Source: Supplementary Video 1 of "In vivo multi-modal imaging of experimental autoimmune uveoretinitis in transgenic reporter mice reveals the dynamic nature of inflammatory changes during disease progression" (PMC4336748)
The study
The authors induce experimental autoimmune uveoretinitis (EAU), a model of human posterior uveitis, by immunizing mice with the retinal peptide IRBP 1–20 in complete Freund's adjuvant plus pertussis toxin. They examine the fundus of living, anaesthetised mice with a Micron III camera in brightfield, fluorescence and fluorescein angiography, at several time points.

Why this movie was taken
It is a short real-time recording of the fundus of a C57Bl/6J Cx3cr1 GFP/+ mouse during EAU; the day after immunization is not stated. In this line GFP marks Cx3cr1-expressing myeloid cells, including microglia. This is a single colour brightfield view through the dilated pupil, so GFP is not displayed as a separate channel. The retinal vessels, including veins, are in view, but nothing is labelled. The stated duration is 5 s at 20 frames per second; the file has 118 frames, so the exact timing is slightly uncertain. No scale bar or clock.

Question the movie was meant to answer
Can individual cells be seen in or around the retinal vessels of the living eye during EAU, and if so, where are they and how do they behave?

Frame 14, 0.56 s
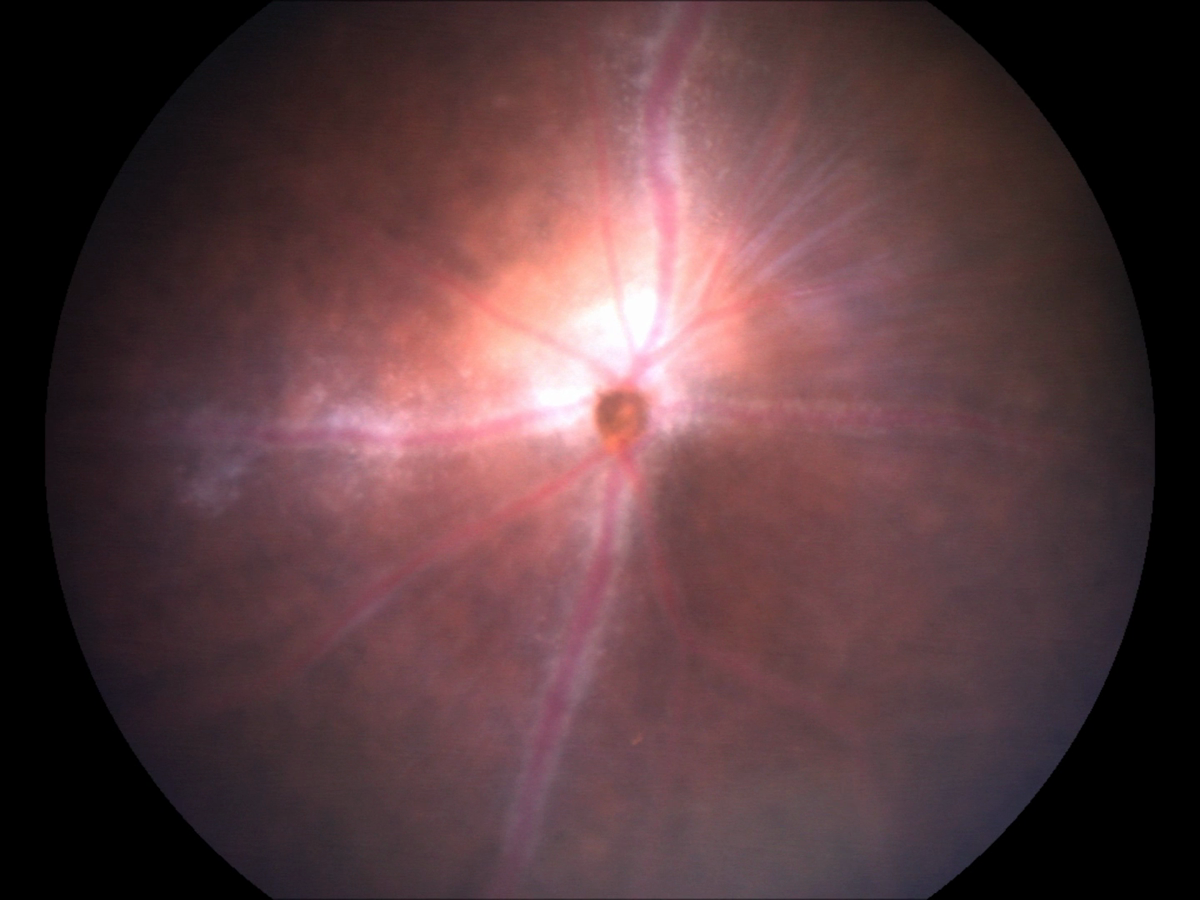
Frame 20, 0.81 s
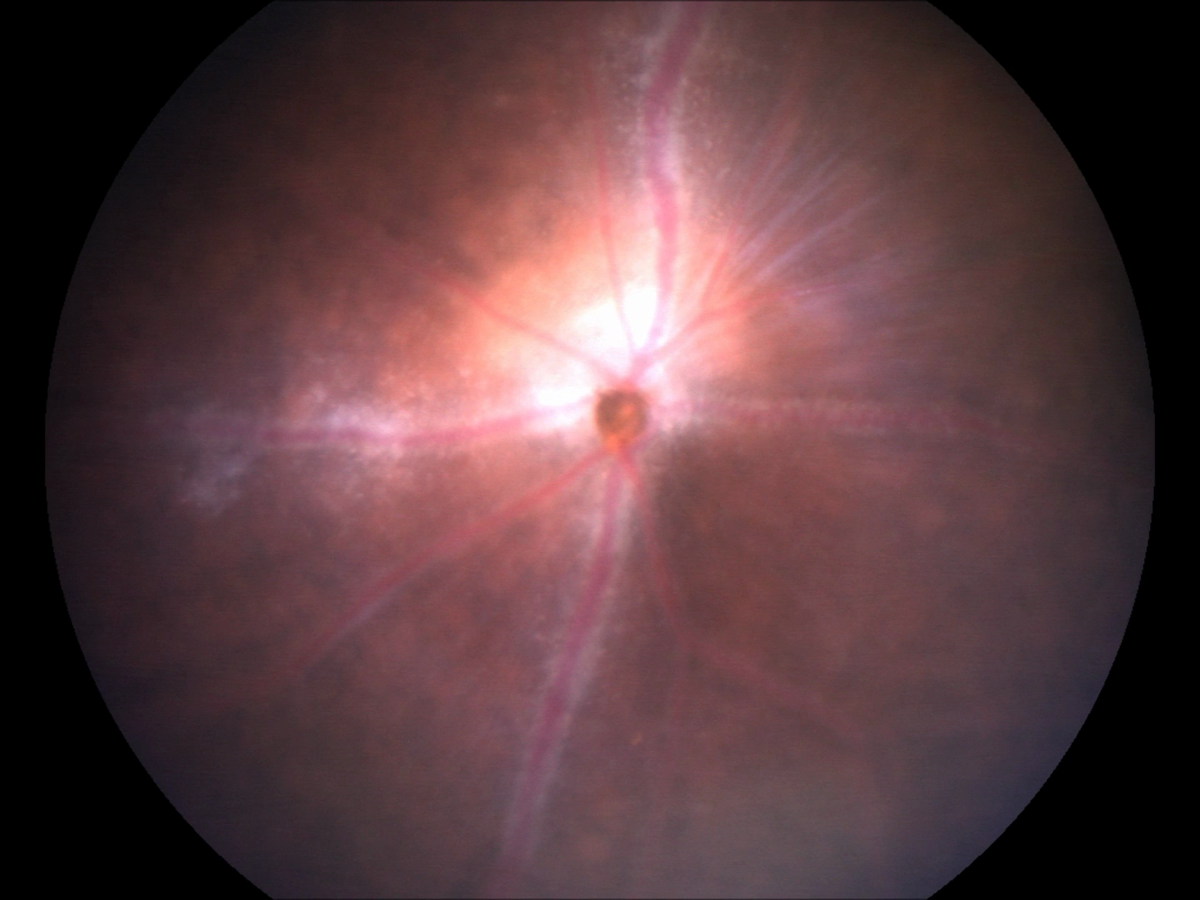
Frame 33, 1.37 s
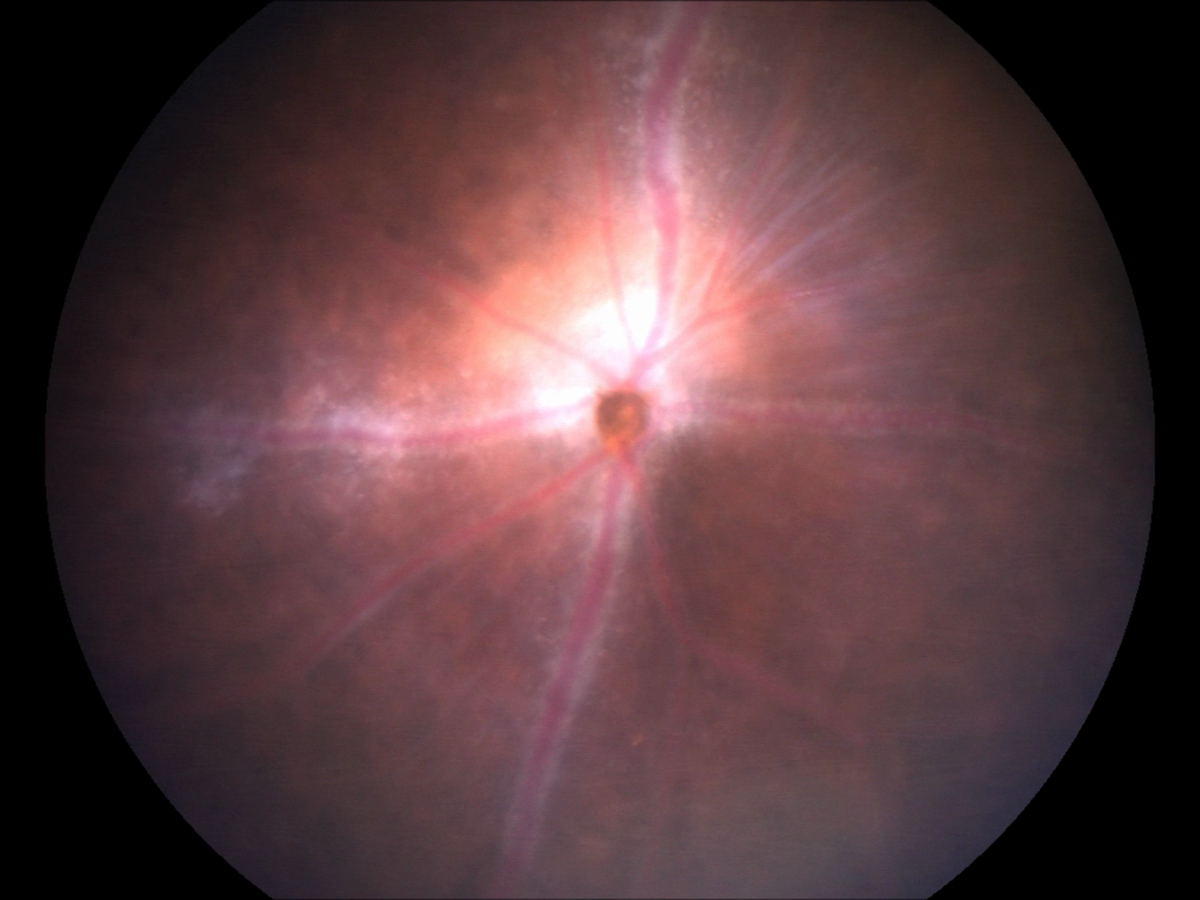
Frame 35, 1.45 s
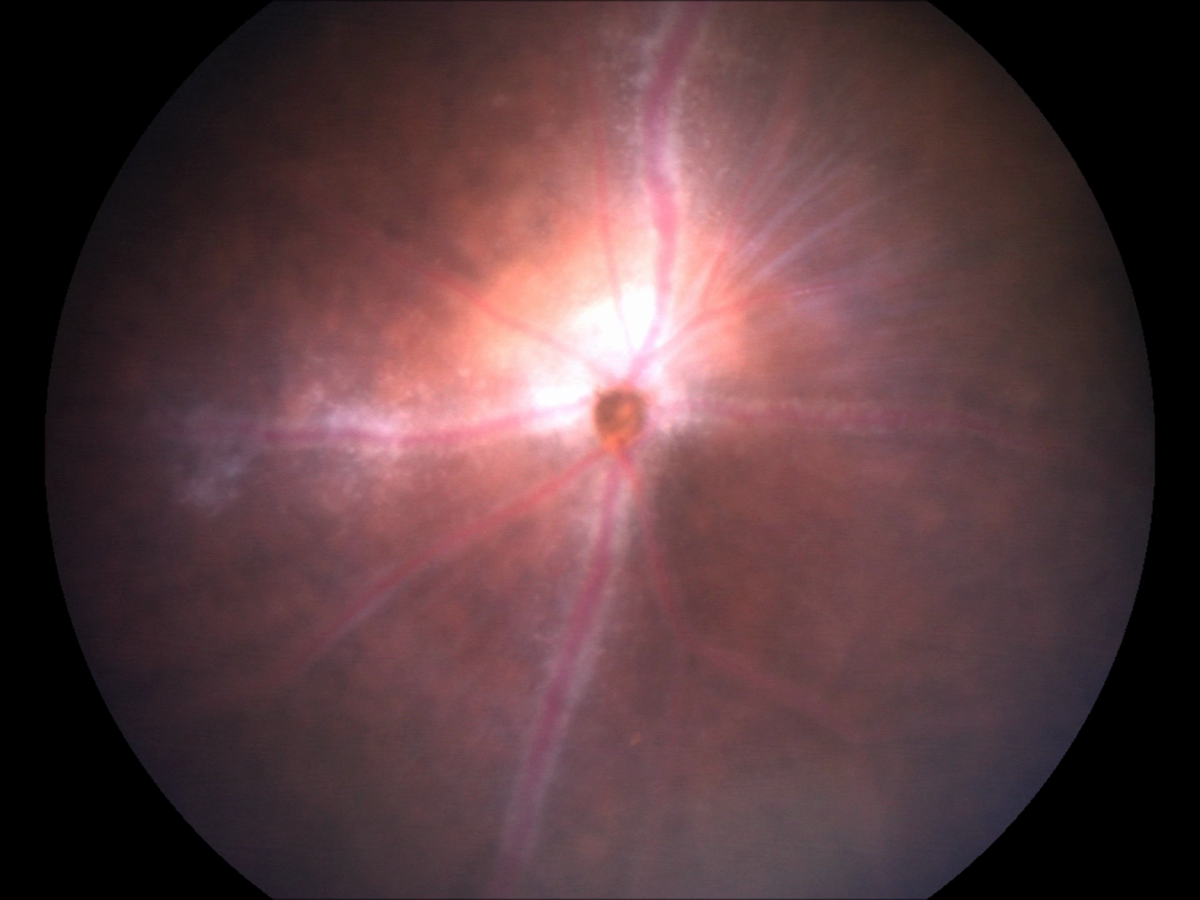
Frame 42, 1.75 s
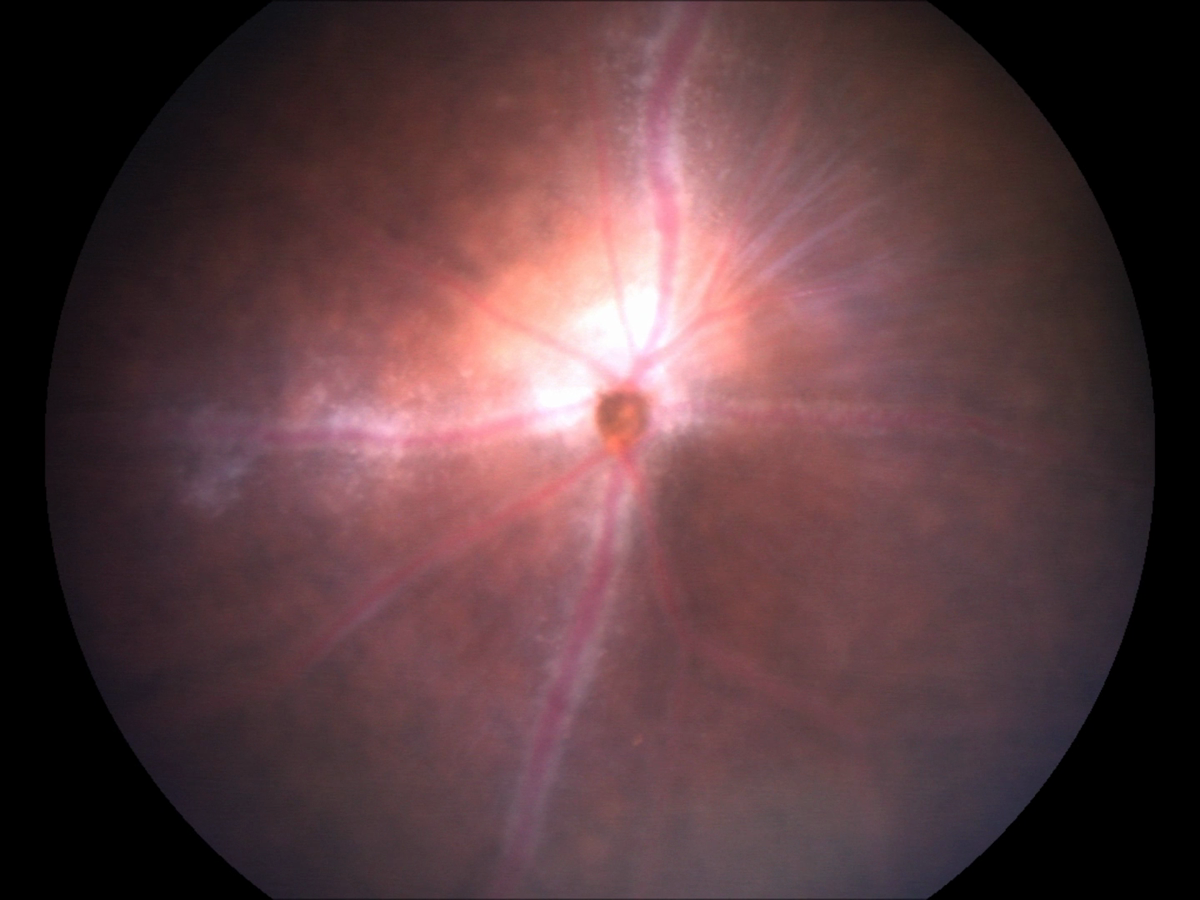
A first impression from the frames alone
Part of the pale venous sheath is a slowly moving cell layer, possibly inside a lumen about twice as wide as the red column. Frames, as tracked in the notes: specks move toward the disc over the blood column and in the inner margin, out to about one column width from the vessel midline. Specks farther out stay put. Knowledge: perivenous sheathing in uveitis is usually read as cuffing outside the wall, while rolling leukocytes occupy a thin marginal layer. Inference: if all the moving specks are intravascular, the lumen is about two column widths across and the visible red column is only its core. The marginated layer would then be unusually thick. Some clinical-looking 'sheathing' would be live marginated leukocytes that could disappear quickly if adhesion were blocked.

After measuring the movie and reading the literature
Rolling white cells form veins' moving inner border
In one inflamed mouse eye, the inner edge of the pale border along all four large retinal veins shows specks, most likely white blood cells rolling just inside the wall, creeping toward the optic disc, while the outer part of the border stays still.

Nothing in this movie labels the lumen, the vessel wall or the cells, so where the specks lie relative to the wall is inferred. The paper presents it as leukocytes rolling in retinal veins. The first reader proposed that part of the pale sheath is an unusually thick moving layer inside a lumen twice as wide as the red column.

The motion is real. The file holds 89 distinct frames among 118. After registration, residual change forms two rails along each large vein, weaker over the blood between. Kymographs show tracks slanting toward the disc, the direction of venous flow, with fixed lines farther out. It appears in four of four large veins and none of four control vessels. It reaches past the red column on seven of eight vein sides; one side of the left vein shows none there. Beyond about 17 px it is absent or weak, with one clear exception at the upper vein.

The pale margin therefore has two parts. The inner slope moves; the palest lines lie outside the moving zone in all four veins, and the outer band is still for five seconds. The moving zone is 1.56-1.69 apparent column widths across, so its edge is about 0.8 column from the midline.

Two parts of the reader's interpretation fail or remain open. A lumen twice the column is not shown: a red cylinder seen in projection looks narrower than it is, and correcting for this, blur and the fitting bias leaves the shell of moving cells only about 1-2 px outside the corrected column edge. Thickness is undecided. A tube filled with moving cells is excluded by the dim middle, and two of four veins match a synthetic monolayer, but the other two lie between monolayer and thicker layers, and fits up to 40-50% of the radius are nearly as good. The midline pattern was faster than the edges in two of four veins. I favour one cell layer because rolling needs wall contact, but only at about 60%.

Whether the still part is outside the wall cannot be settled; firmly attached cells would also be still. The paper's histology shows many cells around dilated veins and some inside, favouring true cuffing for much of it.

Rolling along inflamed retinal veins is already known, without labels and with acridine orange. EAU grading treats the sheath as perivascular. What is left as new is modest: a measured boundary between moving and static parts of the pale margin, in four veins of one eye.

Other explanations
1. Thick multicell moving layer, ~25%. For: middle/rail ratio in 2 of 4 veins and fits up to half the radius not rejected; midline faster than edge in 2 of 4. Against: 2 of 4 veins match a monolayer; most of the visible pale band is static.
2. Cells moving outside the wall, ~3%. For: disc-ward perivascular movement is reported in this model. Against: reported ~10 um/min, up to 31 um/min (PMC5179567); here about 11-21 px every second, which would need an implausibly small pixel.
3. Eye motion, pulsation or registration error, <2%. Against: frame shuffling, local registration, 0 of 4 controls, static specks.
4. Motion confined to the red column and spread only by blur, ~10%. For: projection and bias corrections leave an excess of only about 1-2 px in radius. Against: rails peak at the column edges and synthetic shells placed at 9 px give edges at 10-11 px, while lower, left and right veins with corrected column radii of 8-11 px show edges at 9-16 px; one left-vein side (9 px) does fit this rival.

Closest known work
PMC4336748 (source, opened): same movie, rolling in veins stated; no division of the sheath. PMC7556865 (nearest other, passages opened): label-free adaptive optics in mouse endotoxin uveitis shows venous rolling, crawling, transmigration, perivascular accumulation and lumen dilation, at better resolution; differs in model and, in the passages read, does not divide a clinical sheath into moving and static parts. PMC2569143 (opened): acridine-orange rolling along major retinal veins, not arteries, endotoxin uveitis. PMC8979956 (opened): EAU histology with peri- and intravascular cells, leukostasis. PMC5179567 (opened): slow perivascular movement in EAU. PMC10377264 (opened): EAU grading treats sheath as perivascular infiltrate and grades its thickness against the vessel. PMC7700516 (opened): rolling 20-57 um/s in non-retinal venules. Left as new: the measured moving/static boundary within the pale margin of four veins in one EAU eye.

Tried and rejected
Covariance peak shift as a speed: pinned by speck width, replaced by sheared stacks checked on synthetic movies. My first lumen estimate of 1.6-2 columns: withdrawn after the synthetic test showed fit bias and projection explains much of it. My first claim that similar edge and midline shifts prove a monolayer: withdrawn. Raw temporal SD before registration: jitter. Micrometre conversion: no scale. Naive fluorescence movie as matched control: wrong modality.

